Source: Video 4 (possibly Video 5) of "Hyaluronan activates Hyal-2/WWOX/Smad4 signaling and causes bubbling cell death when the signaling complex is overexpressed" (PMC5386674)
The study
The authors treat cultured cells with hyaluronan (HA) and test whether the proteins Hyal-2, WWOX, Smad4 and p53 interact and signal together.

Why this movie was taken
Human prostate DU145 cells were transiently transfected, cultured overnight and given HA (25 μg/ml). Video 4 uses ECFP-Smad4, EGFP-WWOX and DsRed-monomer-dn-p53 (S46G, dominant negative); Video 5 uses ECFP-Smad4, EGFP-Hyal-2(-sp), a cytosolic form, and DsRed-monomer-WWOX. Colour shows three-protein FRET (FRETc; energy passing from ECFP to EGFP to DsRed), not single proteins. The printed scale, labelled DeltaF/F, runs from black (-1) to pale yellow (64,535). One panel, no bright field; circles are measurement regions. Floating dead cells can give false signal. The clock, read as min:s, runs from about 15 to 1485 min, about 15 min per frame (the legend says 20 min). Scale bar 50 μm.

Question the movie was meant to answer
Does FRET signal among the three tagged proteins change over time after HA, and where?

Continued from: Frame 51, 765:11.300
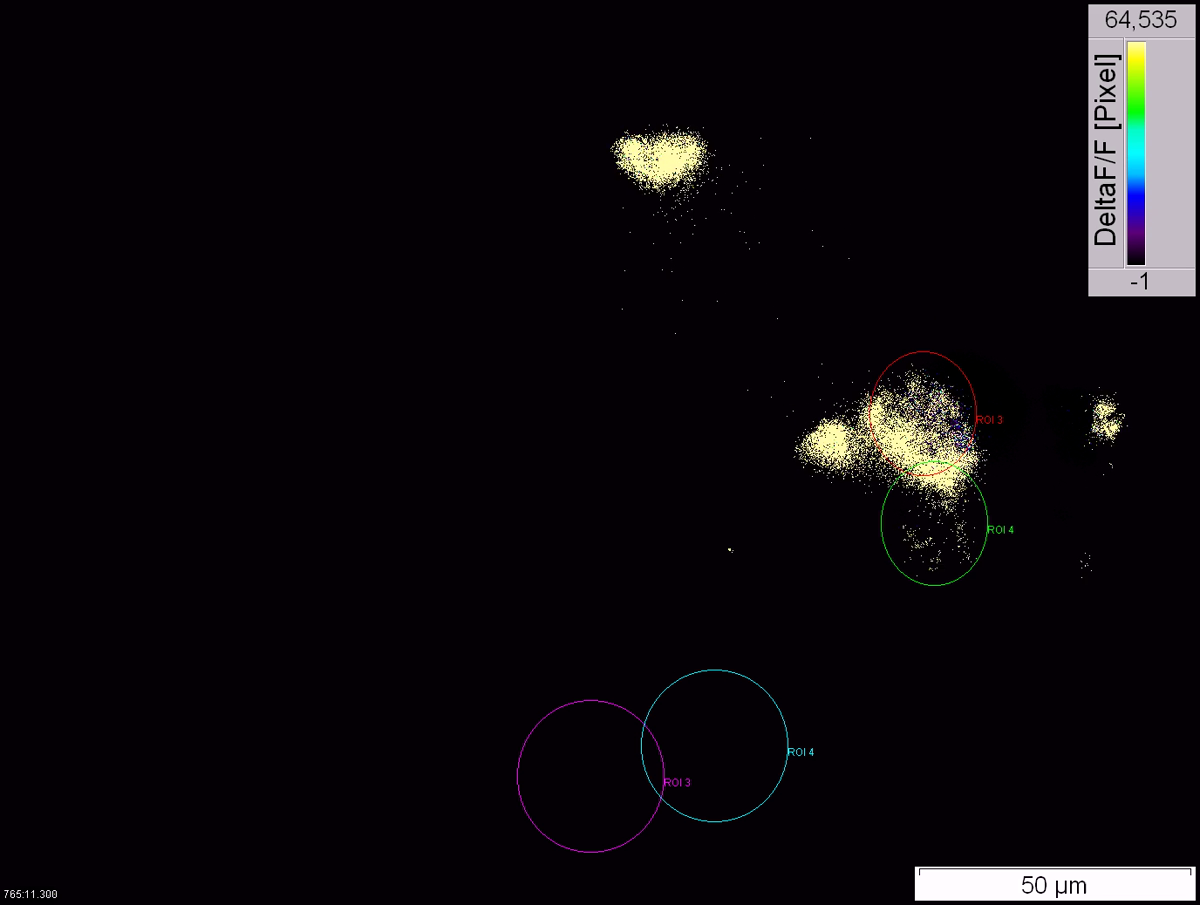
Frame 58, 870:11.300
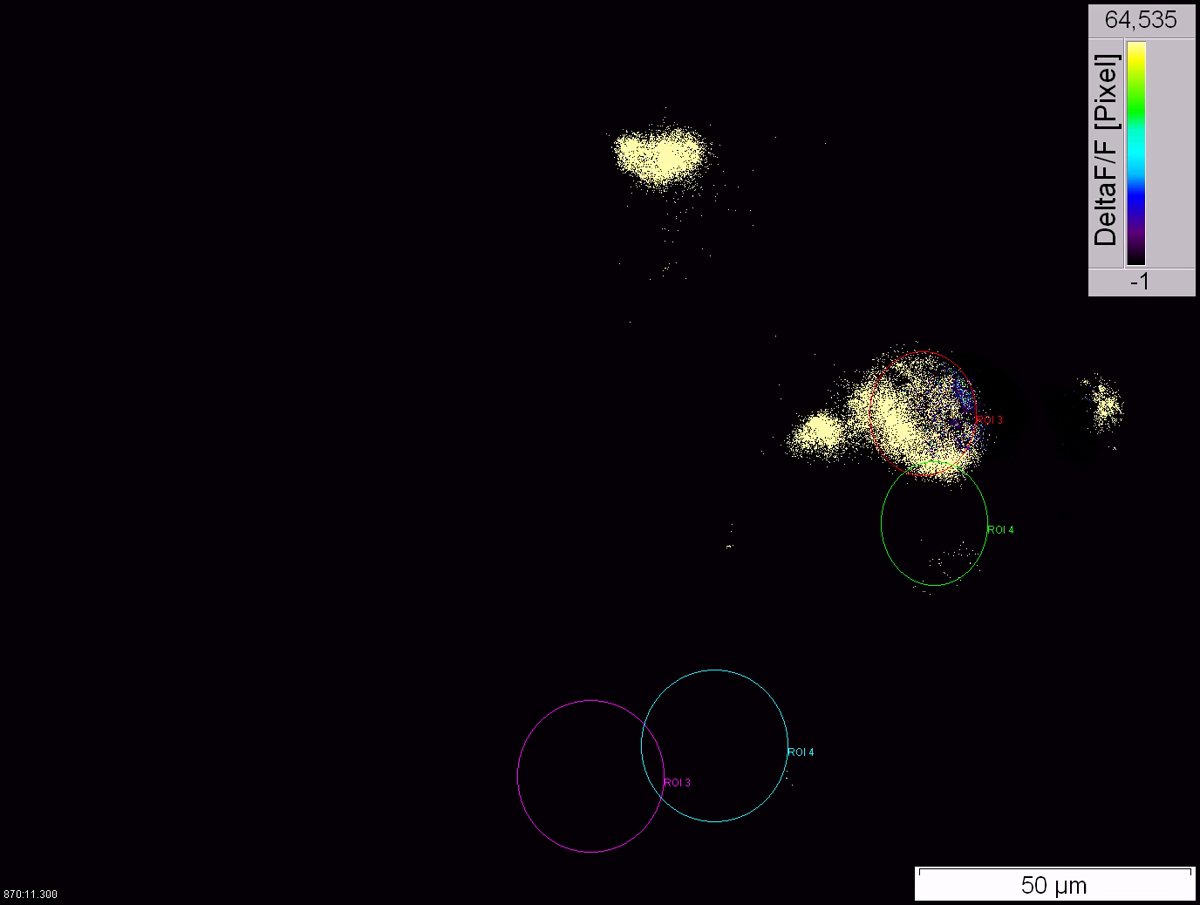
The trio-bearing group is settling into one rounded, cell-sized body about 23 µm across that now fills most of the upper measured region. Its upper edge advances 4–5 µm over 105 min while its lower edge withdraws 3–4 µm, far slower than the earlier shift of 6–7 µm in 15 min. Slow spreading at one side with retraction at the other suggests a quieter, attached cell, though several overlapping cells remain possible.

Low values become more numerous along the outer side, beside a persistent dense crescent. Reoccupied high-baseline ground still explains this best, but weaker Smad4–WWOX–dn-p53 proximity there cannot be excluded, and the crescent is not proof of a nucleus or cytoplasm boundary.

The side patch moves 2–3 µm outward and shrinks yet stays joined by a sparse bridge, which argues against completed division. In the lower region, the remaining clumps gather, with a few specks just beyond its far edge at 840–855 min, then disperse by 870 min, as retraction residues might. The outlying fragment loosens; the isolated body barely changes, and the other two regions remain essentially dark.

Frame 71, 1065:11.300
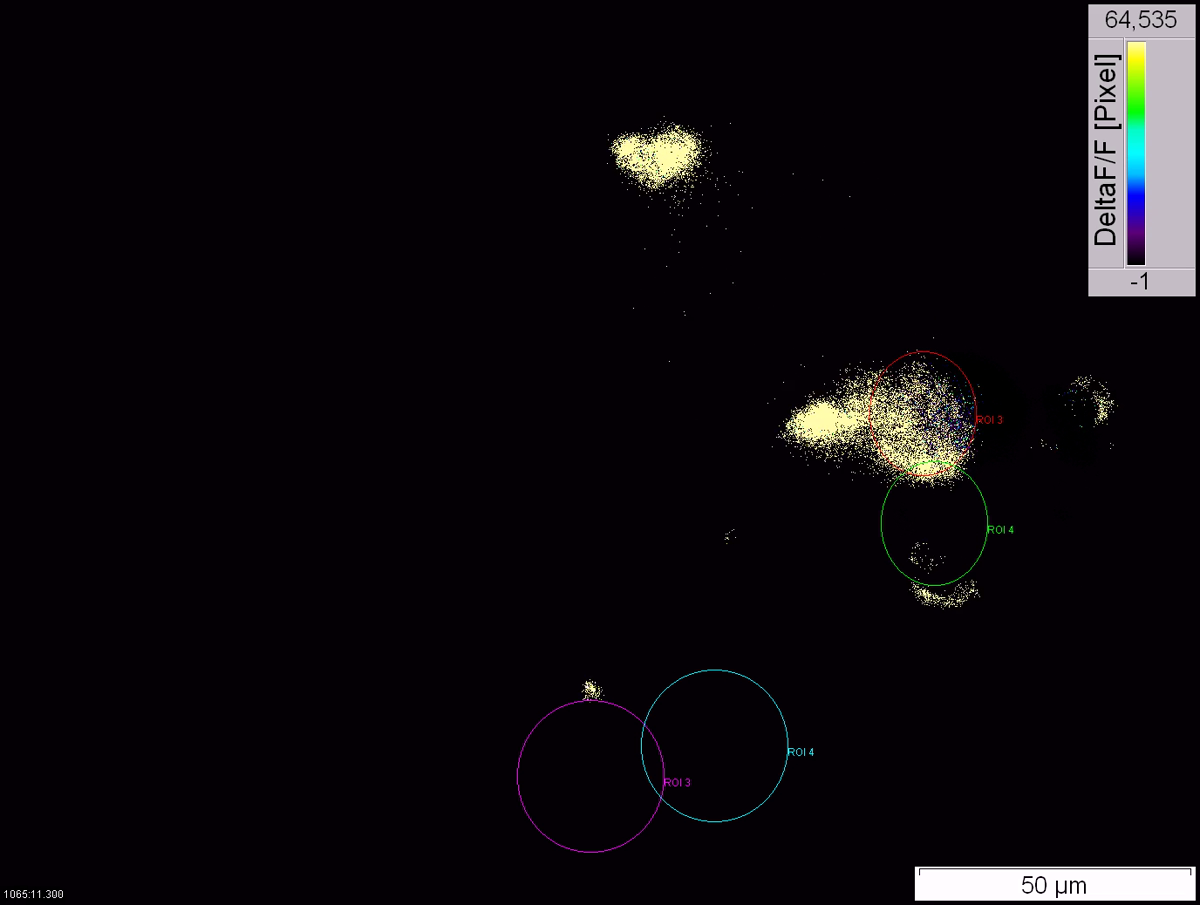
The trio-bearing body is evening out its contents while the tethered side patch fills again. The dense inner crescent thins into a more uniform, sparser signal, mostly by 975 min. The patch then thickens and broadens its bridge to the main body, yet moves only about 2 µm. Material flowing back into a lobe of the same cell fits best, although an overlapping neighbour could look similar. The crescent's loss shows that it was no fixed compartment. New Smad4–WWOX–dn-p53 binding in the patch, with dissociation in the body, remains possible.

Just beyond the lower neighbouring region, a speckled arc appears by 975 min and widens to about 12 µm, while the outlying fragment opens into a partial ring. These could be spreading cell edges or rims of rounded debris.

A focus about 3–4 µm wide touches one distant region's edge at 1005 min, is absent at 1035 and returns by 1065, suggesting floating debris rather than an HA response. The isolated body stays put, and both distant regions remain dark inside.

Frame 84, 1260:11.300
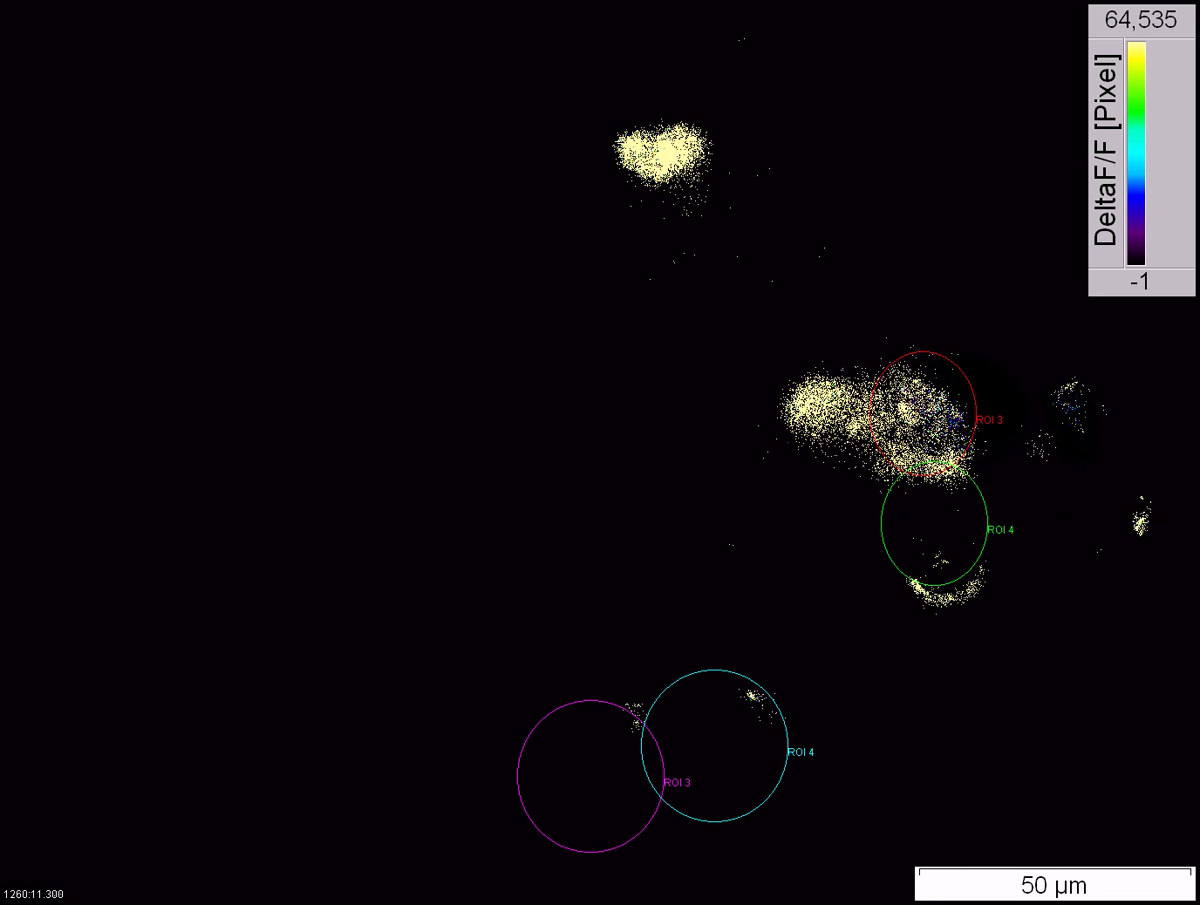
The trio-bearing body stays largely in place but keeps thinning, while its tethered side patch loosens only at the end. The body's signal becomes sparser across the upper region, with low values persisting on high-baseline ground. The patch stays dense until 1230 min, then by 1260 min becomes a rounder, less dense lobe about 13 µm across, shifted roughly 3 µm, with material still joining it to the body. Relaxation or spreading of a lobe explains this best; loss of Smad4–WWOX–dn-p53 proximity, reporter bleaching or declining expression could also contribute, although the isolated body's undiminished signal argues against strong bleaching.

The arc below the lower region barely advances in over three hours, weakening the spreading-edge idea and favouring a stationary rim or residue. The outlying ring breaks up and gains low values.

The focus at the distant region's edge slides along it by 1155 min and is absent at 1200–1230 min. Small clusters appear in or beside both distant regions by 1260 min, and another body about 5 µm long appears elsewhere by 1230 min. Drifting debris remains likelier than delayed HA responses. The isolated body barely changes.

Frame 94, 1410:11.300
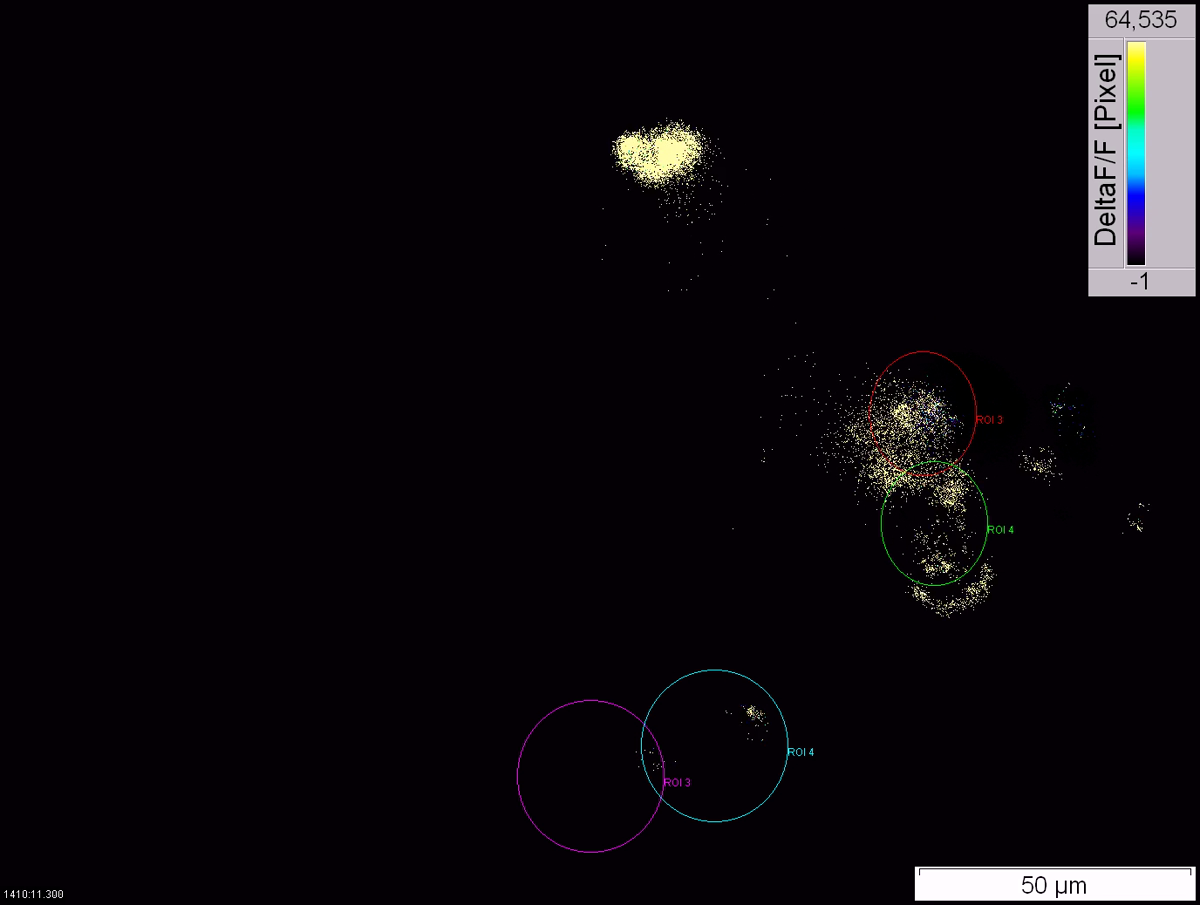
The trio-bearing body loses its side patch and now pushes toward the lower neighbouring region. The patch becomes a sparse cloud almost in place by 1290 min, with nearly three quarters of its lit area gone in 30 min, and only scattered specks remain by 1335. Because it fades without an obvious inward shift or matching gain in the body, simple retraction fits poorly. The lobe probably thinned, lifted out of focus or leaked its contents; Smad4–WWOX–dn-p53 dissociation there is possible, but abrupt loss in one lobe makes uniform bleaching or declining expression unlikely as the main cause.

Meanwhile a lobe extends about 4 µm into the lower region, mostly by 1335 min, and sparse material later appears between it and the arc. The arc may therefore be the rim of a thin cell or extension, rather than the inert residue I favoured, though new binding cannot be excluded.

A small cluster stays inside one distant region, peaking at 1305 min then fading; its persistence suggests loosely attached material rather than free-drifting debris. The isolated body barely changes.

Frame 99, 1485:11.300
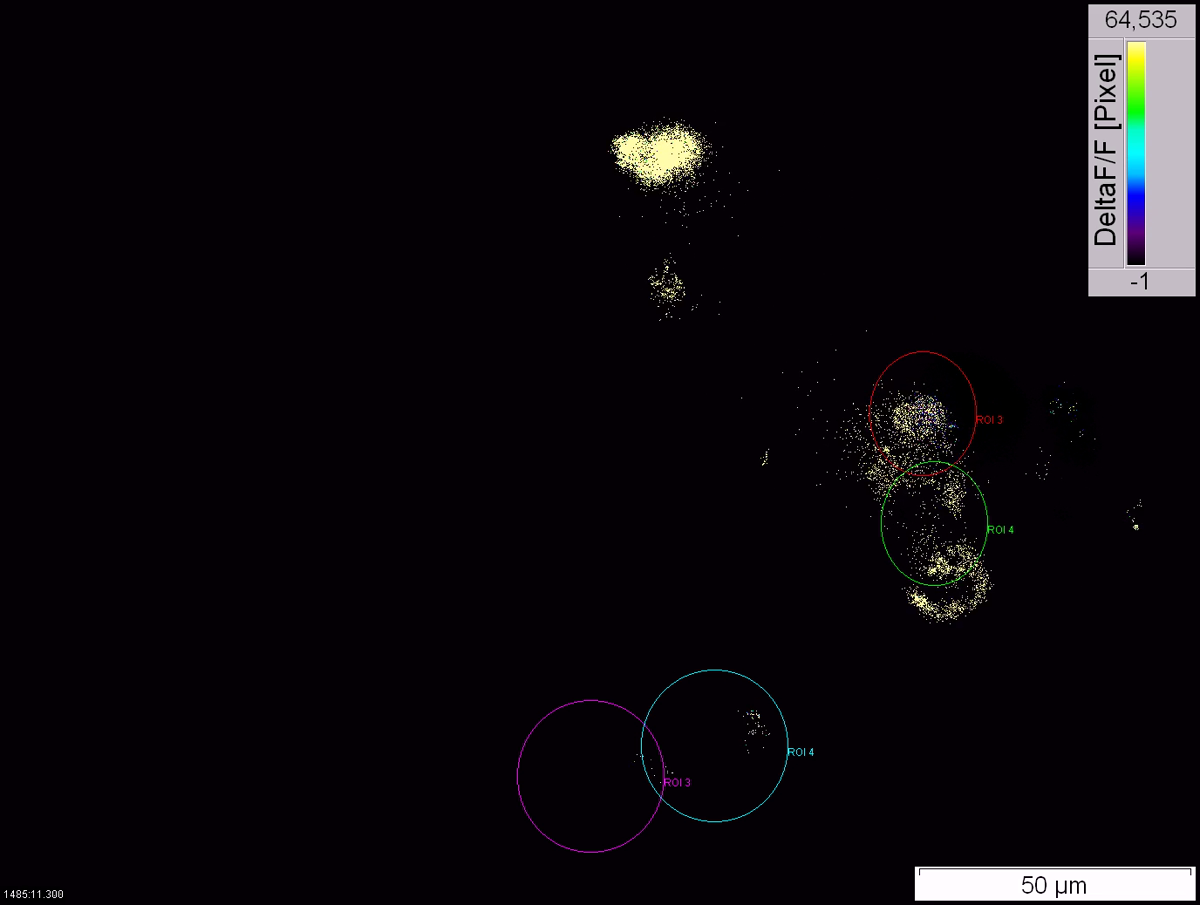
The trio-bearing body is losing signal from its outskirts, leaving a rounder core about 10 µm across in the upper measured region. Its lit area falls by about 40% in 75 min, and the dense edge facing the lower region thins mainly after 1455 min. Peripheral thinning or retraction fits. The core could be nuclear, where Smad4 and p53 can act, but a thicker cell centre would look similar, and in related work the complex with normal p53 did not accumulate in the nucleus (PMC5864757). A focus about 1 µm wide persists at the body's flank from about 1440 min, perhaps a vesicle or aggregate.

Below it, material at the lower region's far side thickens and meets the arc, outlining a partial ring about 13 µm wide. This favours a rounded cell or lobe over the thin extension I suggested, though local Smad4–WWOX–dn-p53 binding is possible.

The outlying fragment disperses, while a 6 µm cluster appears near the isolated body only at 1485 min, probably drifting or shed material. The isolated body keeps its full lit area, so the main body's loss is local, though saturation would hide modest bleaching. Late signal remains local and redistributed, with no clear field-wide HA response.

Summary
DU145 cells carry Smad4, WWOX and dominant-negative p53 (S46G). In related work, HA acting through membrane Hyal-2 assembled Smad4, WWOX and normal p53, and dominant-negative p53 blocked this (PMC5864757); energy transfer here reports nanometre-scale proximity of the trio. At 15 min one cell or small group gives a signal low on the scale, and its outer part soon falls below its starting level. Between 45 and 60 min the rest jumps to the top of the scale, but the first three time points appear to set the baseline, so this jump does not time any binding. The group then reshapes continually: it compacts by 345 min, reopens, enters the lower neighbouring region by 495–510 min, leaves it by 615–645 min, and settles in the upper region by 765–870 min with a tethered side lobe. Its signal evens out and thins from about 975 min, the side lobe fades by 1335 min, and by 1485 min a sparse core and a partial ring remain. A separate body, arriving by 180 min and jumping about 16 µm by 435 min, stays saturated. Most redistribution probably reflects movement of cells or their contents, with binding changes unresolved.

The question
Only in part. The displayed signal changes in time and place: it moves between the two neighbouring regions (345, 615, 765 min) and is sparse in the main group at 1485 min. It sits in one group, probably adherent, and one probably loosely attached body; the two distant regions stay dark apart from small late clusters. This does not show HA-driven assembly, and the authors' legend for this combination reads "No signaling occurred". Ground that was dark in the first three time points saturates with almost any later signal, so the display shows where signal is detected, not how strong it is. The control with unfused fluorophores also shows saturated points, over a median area about 15% of this movie's. There is no untreated control or clear pre-HA period. Without bright field or single-protein channels, nucleus, cytoplasm, cell number and protein amount cannot be assigned. In the bright-field companion with normal p53, signal covers only parts of rounded, blebbing cells and shifts within them, so a moving patch here need not be a moving cell.

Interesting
1. The side lobe fades almost in place between 1260 and 1335 min, losing about 95% of its lit area, while the isolated body loses none. It may have thinned, lifted out of focus, leaked, or lost local complexes. I am confident of the fading, not the cause. Z-stacks with a membrane dye, a viability dye and separate donor and acceptor channels would distinguish these.

2. The group's signal repeatedly extends and retracts for about 13 hours, then becomes quieter after about 765 min. HA might stimulate motility through receptors such as CD44, the transfected proteins might alter adhesion, or signal may shift inside nearly stationary cells; one group makes this a guess. Bright-field tracking of many cells with and without HA, CD44 blockade or the tagged proteins would test it.

3. A rounded core and a partial ring about 13 µm wide emerge by 1485 min. The core could be nuclear complexes or thick cytoplasm; the complex with normal p53 was reported not to accumulate in the nucleus (PMC5864757). The ring could be a rounded cell's rim or peripheral complexes. Confidence is low. Nuclear and membrane markers, with acceptor photobleaching, would locate true FRET.

